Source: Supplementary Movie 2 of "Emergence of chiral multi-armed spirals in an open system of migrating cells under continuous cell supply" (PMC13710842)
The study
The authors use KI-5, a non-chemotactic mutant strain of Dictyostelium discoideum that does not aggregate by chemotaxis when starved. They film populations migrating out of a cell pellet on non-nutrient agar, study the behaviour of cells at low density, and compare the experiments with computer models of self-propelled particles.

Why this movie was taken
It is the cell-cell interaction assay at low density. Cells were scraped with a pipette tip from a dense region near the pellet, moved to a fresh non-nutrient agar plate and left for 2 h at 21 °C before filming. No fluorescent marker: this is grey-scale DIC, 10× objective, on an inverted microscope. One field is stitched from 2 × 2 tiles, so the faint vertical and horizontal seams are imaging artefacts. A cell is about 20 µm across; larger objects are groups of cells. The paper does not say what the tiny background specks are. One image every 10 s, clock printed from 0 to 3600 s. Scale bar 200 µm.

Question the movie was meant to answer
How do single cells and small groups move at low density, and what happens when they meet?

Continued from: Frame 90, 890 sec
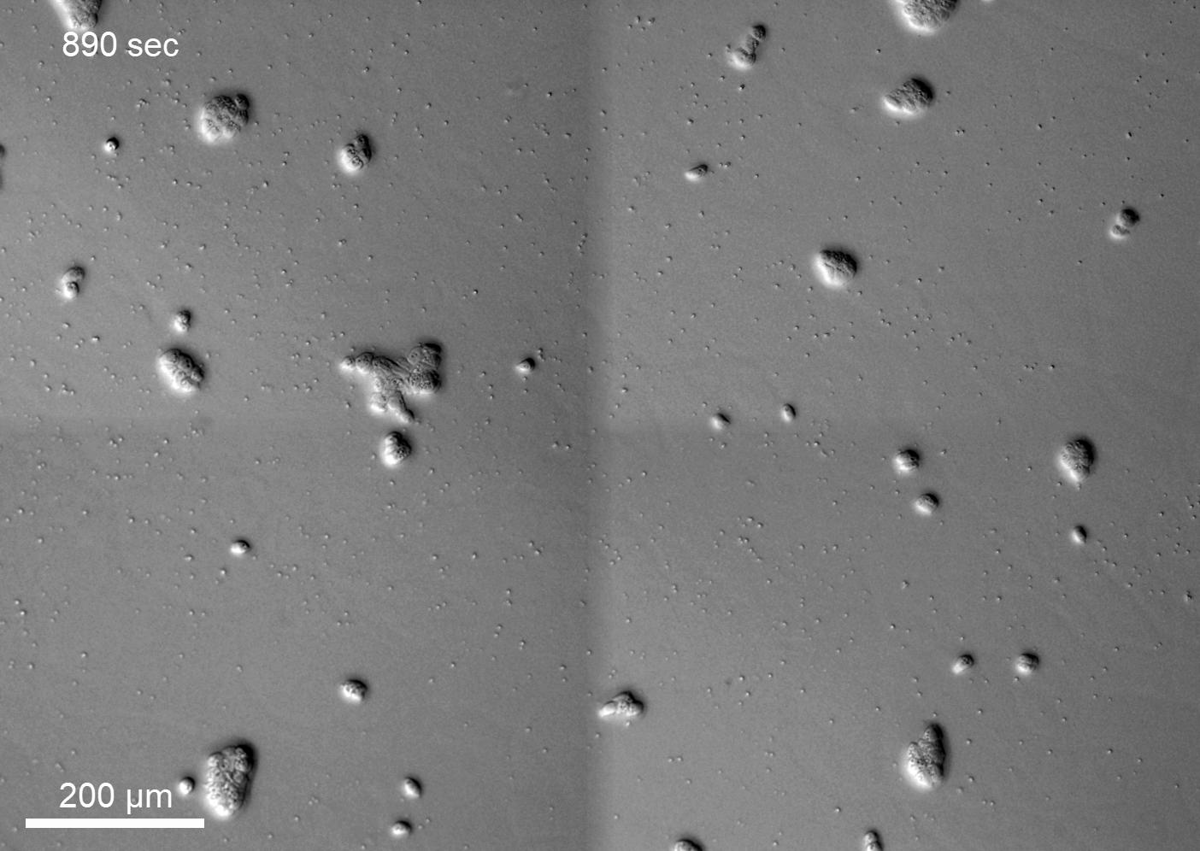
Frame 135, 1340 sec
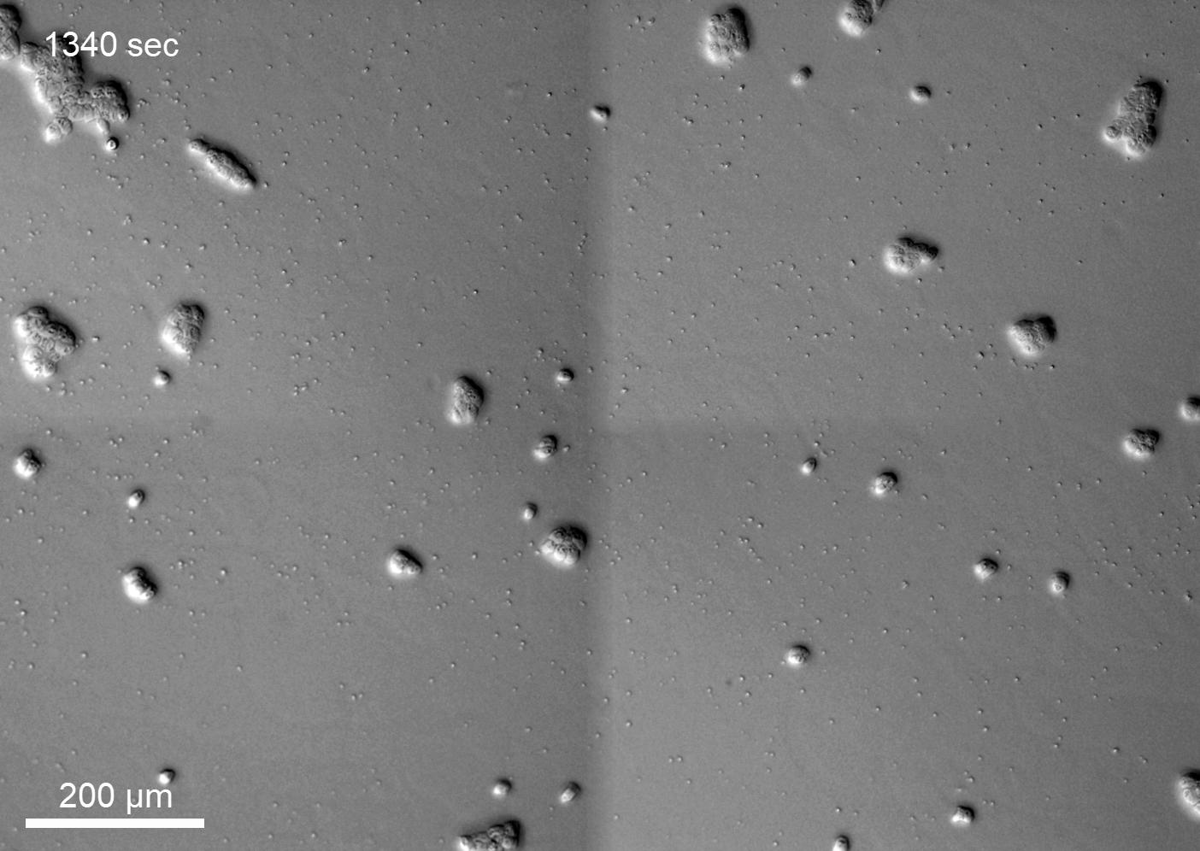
Adhesion still yields to internal pulling, but detached cells keep finding new partners. The three-armed body left of centre straightened into a string about 170 µm long by 960 s, linked by a narrow neck, and by 1040 s was four units in a row. The middle two had joined by 1120 s. Opposed traction at the ends would explain a break at the thinnest region, where few cell contacts share the load. The stationary body there was last visible at about 840 s, touching the cells that built this string; its site was empty by 1020 s, so moving cells can probably carry such a body off.

At upper left, a group entering from the edge met another by 1120 s, but the union parted by 1180 s. One product joined the group beside it by 1200 s, and together they drew into a rod that covered the other stationary body by 1250 s. The rod broke by 1290 s. Its end piece joined a much larger aggregate arriving from the corner by 1310 s and left the body in place, while the slender front took up a lone cell by 1340 s. The second product joined a different neighbour by 1340 s.

Elsewhere, motion was persistent: the top-right group travelled about 260 µm while remaining coherent, whereas the group below it curved onto a new course. Such independent headings again offer no sign of a shared attractant.

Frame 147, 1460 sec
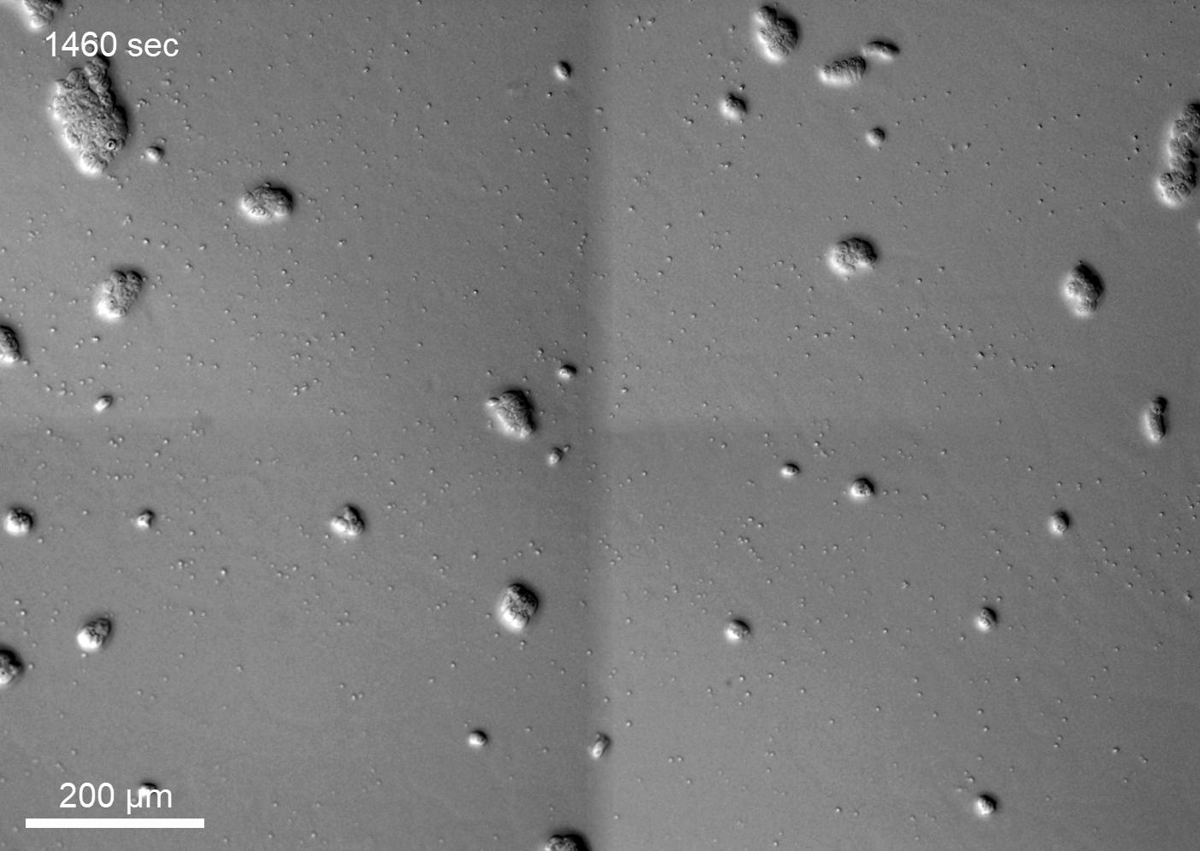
Adhesive groups are pulling themselves into compact bodies in some places while stretching to fission in others. The many-lobed aggregate at upper left drew in its arms and by 1440 s was one oval about 130 µm long, leaving a small unit outside. As it advanced, its margin enclosed the stationary round body without displacing it, further evidence that the body is held to the agar. The nearby spindle also shortened and thickened, so elongation is reversible, probably as cells slide past one another and realign traction.

Near the centre, a group and a small clump converged, touched by about 1420 s and became one compact group by 1460 s. The lone cell behind them drew close but stayed separate.

At the top, one group stretched and shed its rear clump by 1420 s. Its neighbour took up a lone cell by about 1400 s, elongated, then lost a small unit from the opposite end by 1460 s. Gain and loss can thus occur within a minute, perhaps because the newcomer adds a competing pull.

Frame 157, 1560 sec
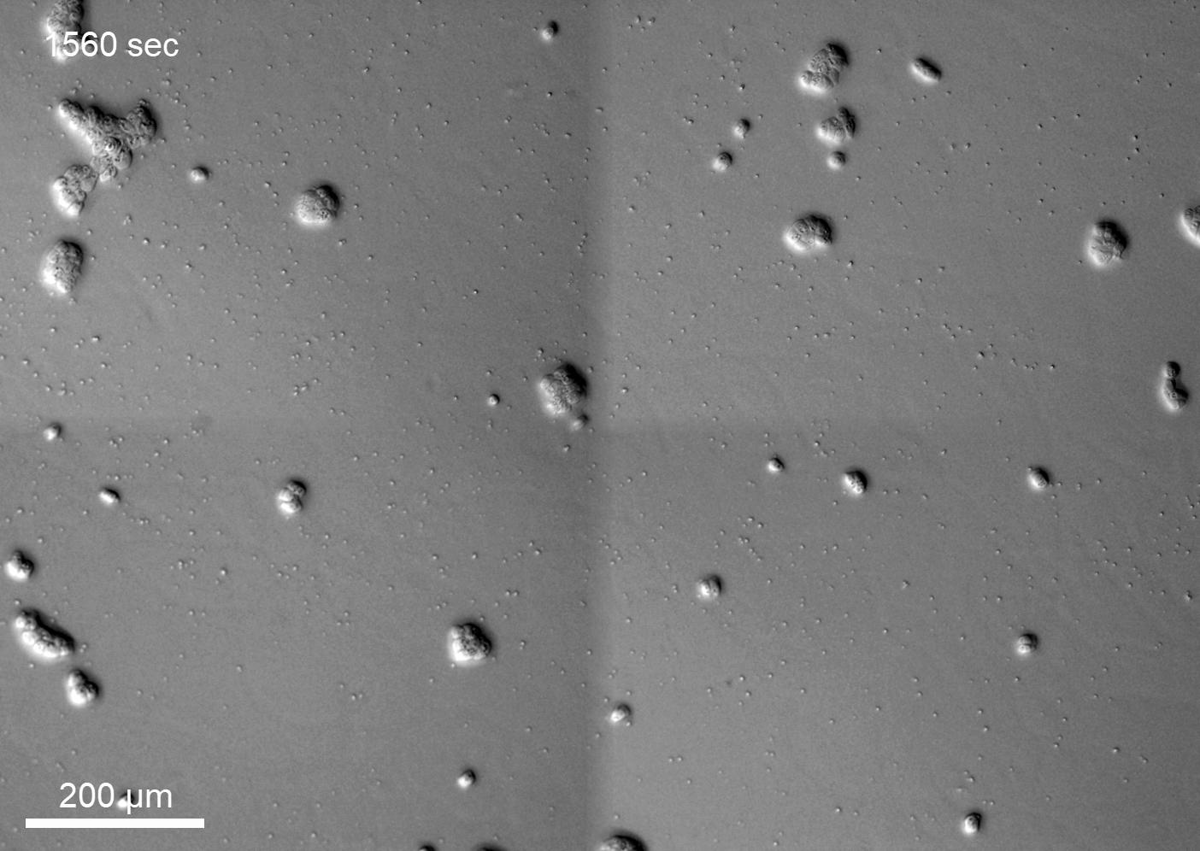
Compactness proves reversible even in the largest aggregate, so rounding up does not lock cells together. The oval at upper left broadened by 1490 s, pushed out a lower lobe by 1510 s and became a branched body by 1560 s, its lobe now held only by a narrow contact. Probably different sets of members gained traction on separate headings; I cannot tell whether that contact will break.

Near the centre, the newly compact group left a small round body behind at its trailing side by about 1480 s, and that body has not moved since. It resembles the stationary body lost earlier from a site about 70 µm away, in the region where this group formed, so the group may have carried it and then let it go; I could not follow it inside. The group took in a cell on its opposite side by 1530 s, and the trailing lone cell has reached its margin, perhaps touching. Capture and release in one group again fit local adhesion rather than a shared attractant.

At the top, a small unit split into two cells by 1540 s, and an earlier shed unit kept moving away. At lower left, an elongated group passed close to a smaller one without visible merger, so nearness alone still does not ensure joining.

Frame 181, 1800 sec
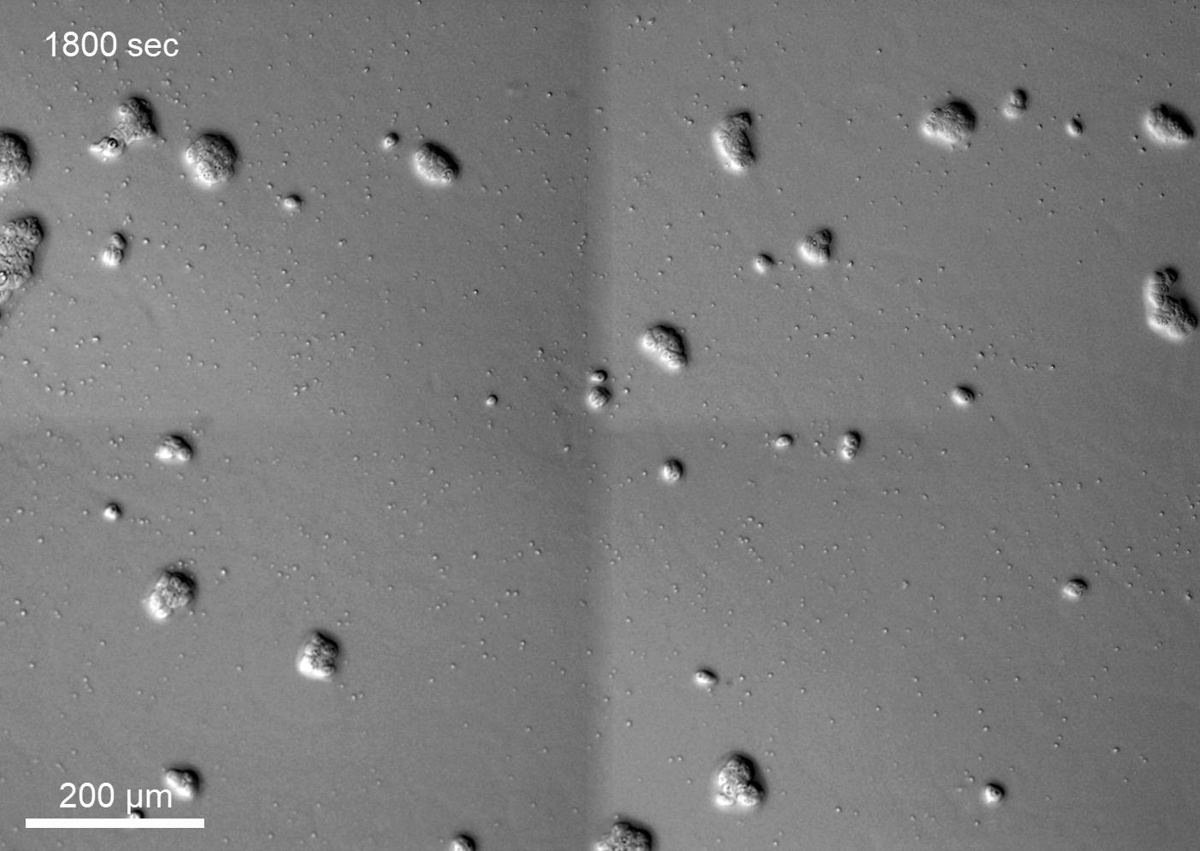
The large upper-left aggregate has resolved its instability by fission, with the departing cells changing partners. Its lower lobe met the group below by about 1600 s, briefly linking three bodies in a row. The original narrow contact failed by about 1680 s, and the lobe went off with its new neighbour toward the edge. Opposed traction probably concentrated on those few cell contacts. The remainder also lost a small unit from its torn end, then was round and compact by 1800 s. The stationary body was again left in place and then overtaken by a different group.

At the top, the middle group split by 1640 s; one half joined the group below by about 1680–1720 s, which also seems to have taken in a lone cell by 1800 s.

The group near the centre left its trailing unit behind by 1640 s, then shed another cell. These two leftovers now lie together, perhaps adhering, while their former group advances alone. Separation thus recycles cells into new encounters.

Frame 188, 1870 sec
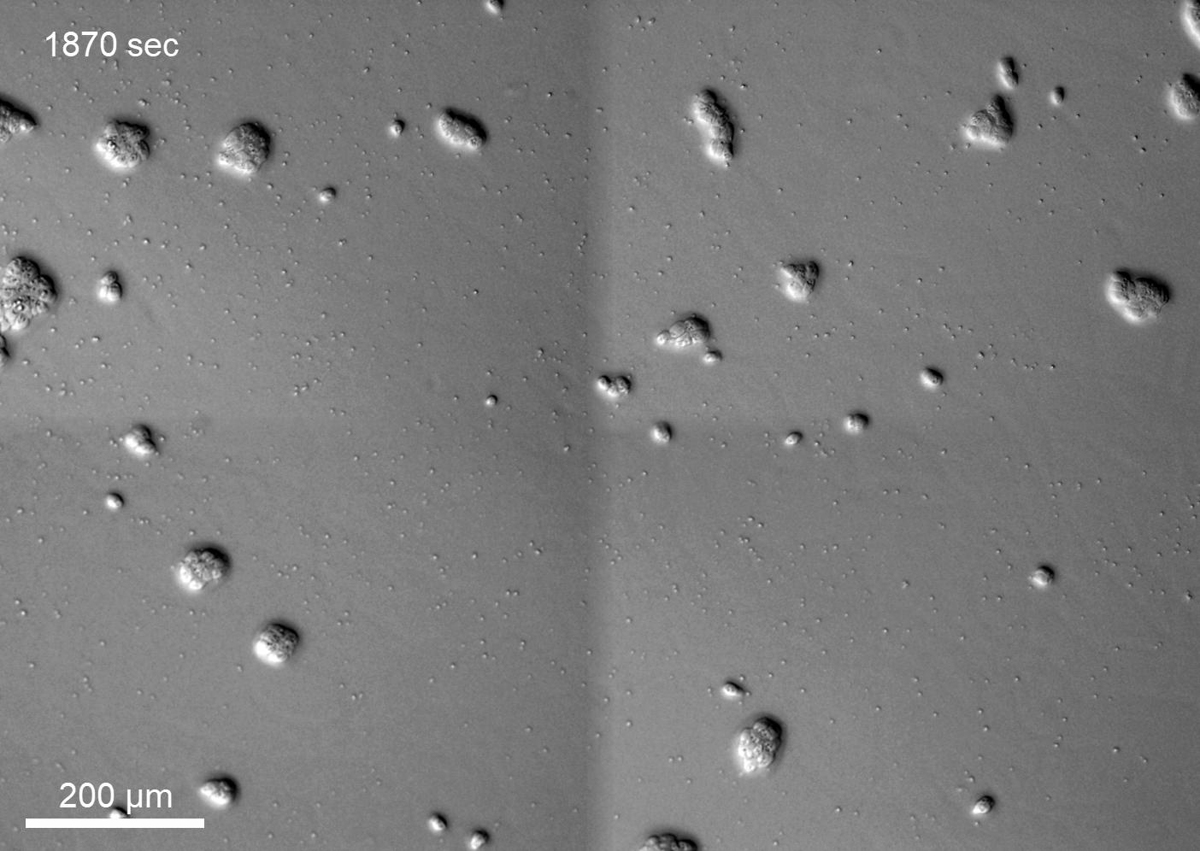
Adhesion is again converting contacts into shared bodies within tens of seconds, while other groups lose cells. At upper left, the group and the small unit beside it formed one elongated body by 1840 s and were compact by 1870 s. They enclosed the stationary body, which kept its place, so this group too crawled over it rather than carrying it along. Right of centre, a lone cell met a small group by about 1840–1850 s and could no longer be distinguished from it by 1870 s.

The two leftovers near the centre were indeed adhering: they stayed joined as they swung from a stack into a side-by-side, lobed cluster. Their former group narrowed, then became triangular and left another cell at its rear, barely separated if at all. A small unit at the lower edge stretched and split by 1850 s.

The top-right group drew a tapered tip toward the unit ahead. This could be the start of following, but lasting contact is not evident.

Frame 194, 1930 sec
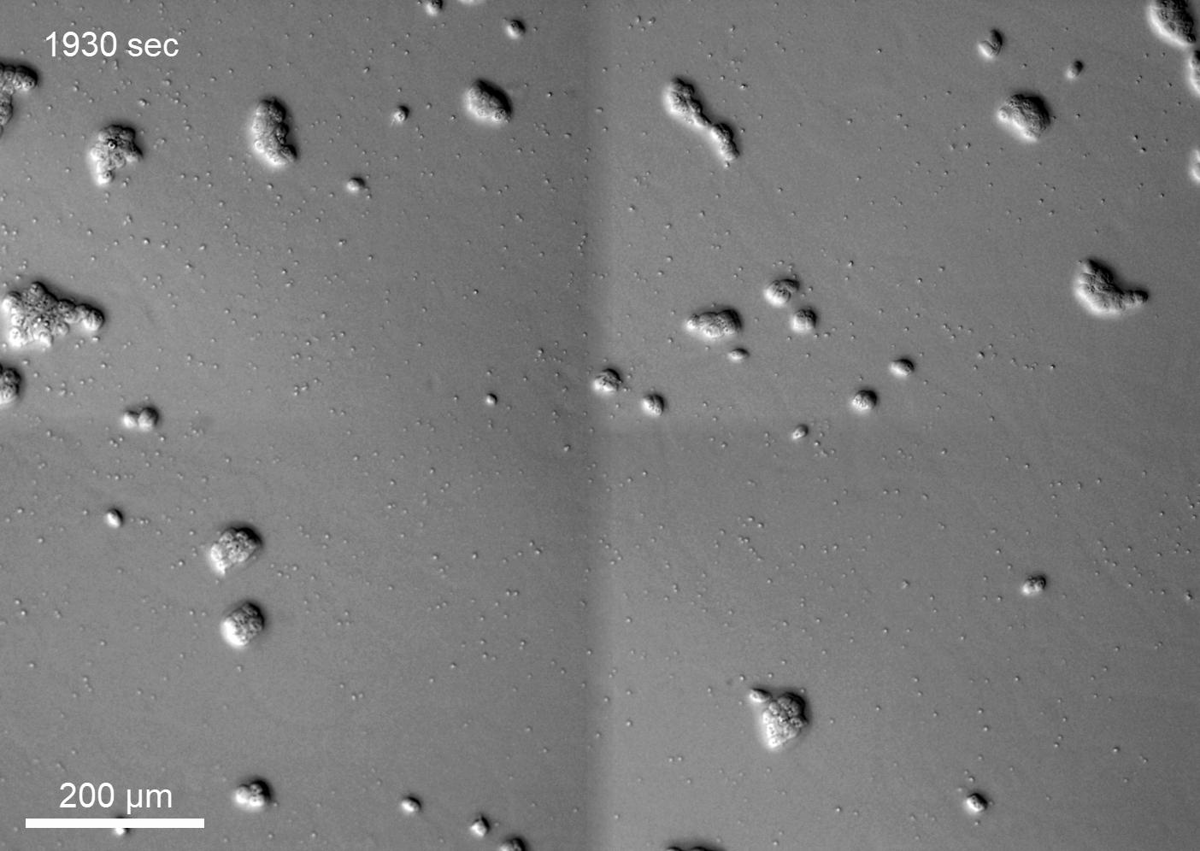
Contact is again adding cells to large groups while weaker units pull apart. The big group at the left edge pushed a tapered front toward the small unit beside it, touched it by about 1920 s and by 1930 s wore it as a side arm. The unit had moved little, so the group did most of the approaching. The lower group right of centre gained a cell too, by about 1910–1930 s, but that cell is still a distinct knob.

Near the right of centre, a compact small group stretched by 1900 s, narrowed to a neck and had split by 1930 s. The top-centre group is following the same course, now a dumbbell with its neck intact, probably because its ends pull on different headings. The cell behind the triangular group is now clearly detached.

The top-right group's tapered tip did not lead to following: it rounded up and the unit ahead drew away. At upper left, the stationary body still sits in place inside the reshaping group.

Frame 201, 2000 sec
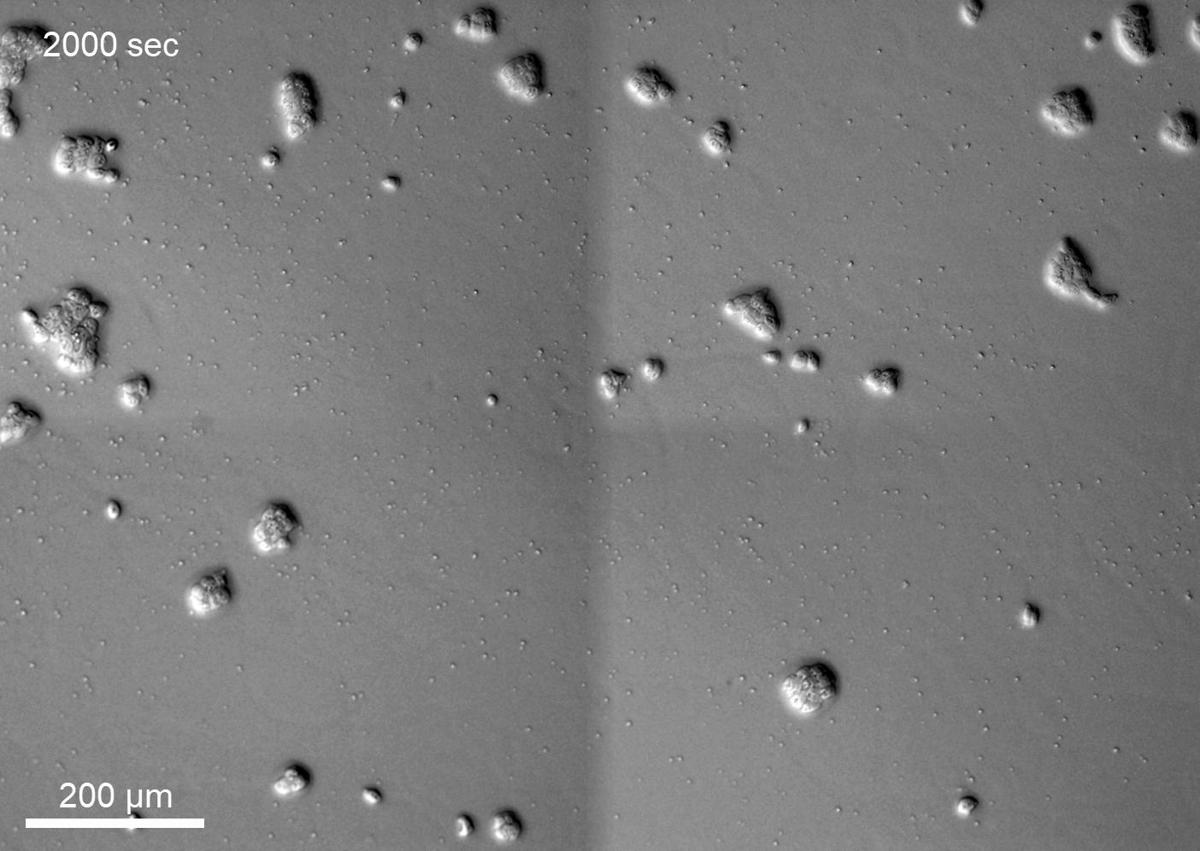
Newly attached cells are being absorbed, yet absorption does not settle a group's traction for long. The large left-edge group drew in its side arm within about 20 s and was a smooth oval by 1960 s, but by 1980–2000 s its margin had broken into separate lobes, probably as members on different sides pulled outward again. The lower group right of centre likewise took in its knob by 1950 s, but it stayed compact and kept advancing.

The top-centre dumbbell parted by 1950 s, and both halves rounded up, showing that each keeps its own cohesion. At upper left, an elongated group tapered at its rear and lost a single cell by about 1990 s.

Right of centre, the triangular group met one of the two small units beside it and was one body with it by 1980 s; the other unit moved off toward the cell previously shed, without clear contact. A nearby pair of small units also joined by 1980 s.

The stationary body is now emerging at its group's trailing margin, still in place.

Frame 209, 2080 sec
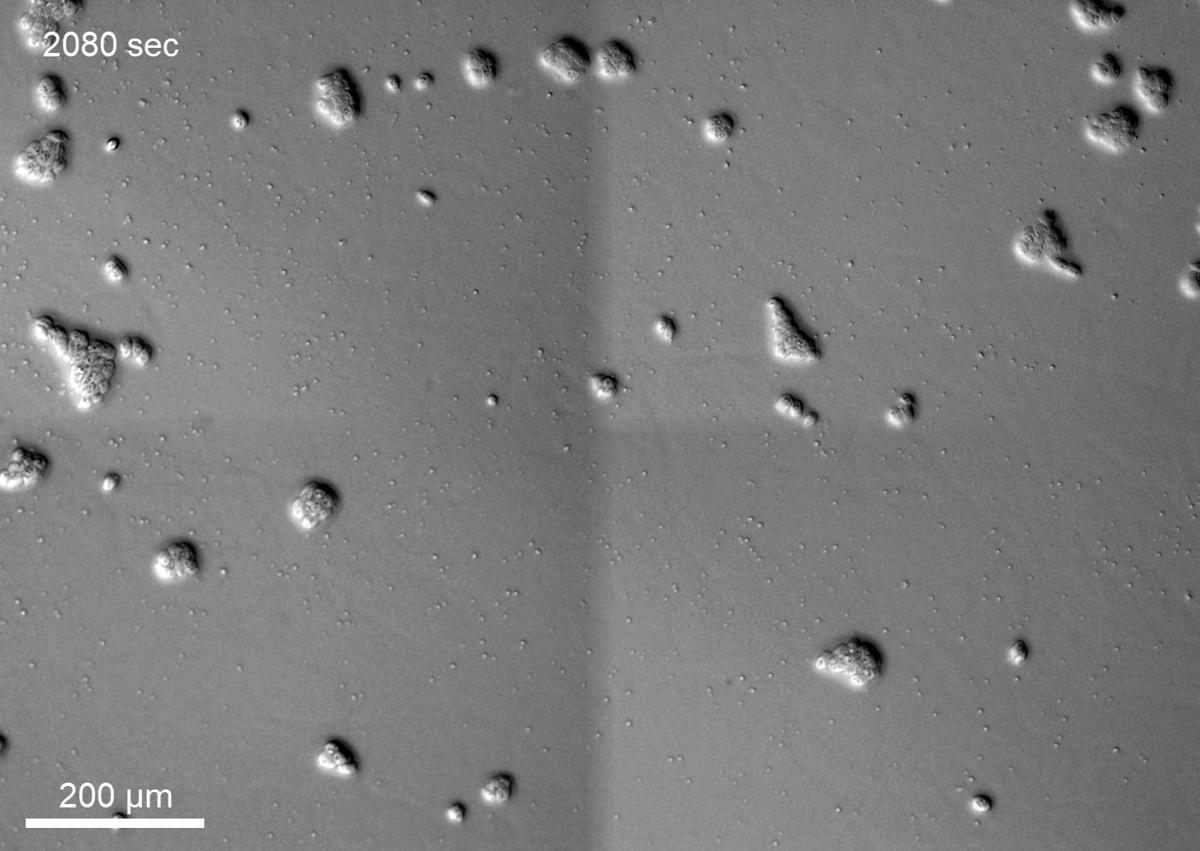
Adhesion is now making contacts that fail almost as quickly as they form. Right of centre, the triangular group stretched toward the small units beside it and was strung together with them by about 2030 s. It then narrowed to a neck and parted by 2050–2070 s; the small unit left below met the nearby lone cell instead. Probably the ends kept pulling apart before enough cell contacts formed to resist them.

The large left-edge group followed up its lobing by shedding a unit from its upper margin by about 2030–2040 s. It then extended an arm one or two cells wide, while another small unit came up to its flank by 2070–2080 s, perhaps touching. At lower left, a lone cell was absorbed into a small group within about 10 s of contact.

Two top-centre groups converged from opposite sides and nearly touch; at upper right, one group shed a unit. The stationary body is free again, left behind unmoved.

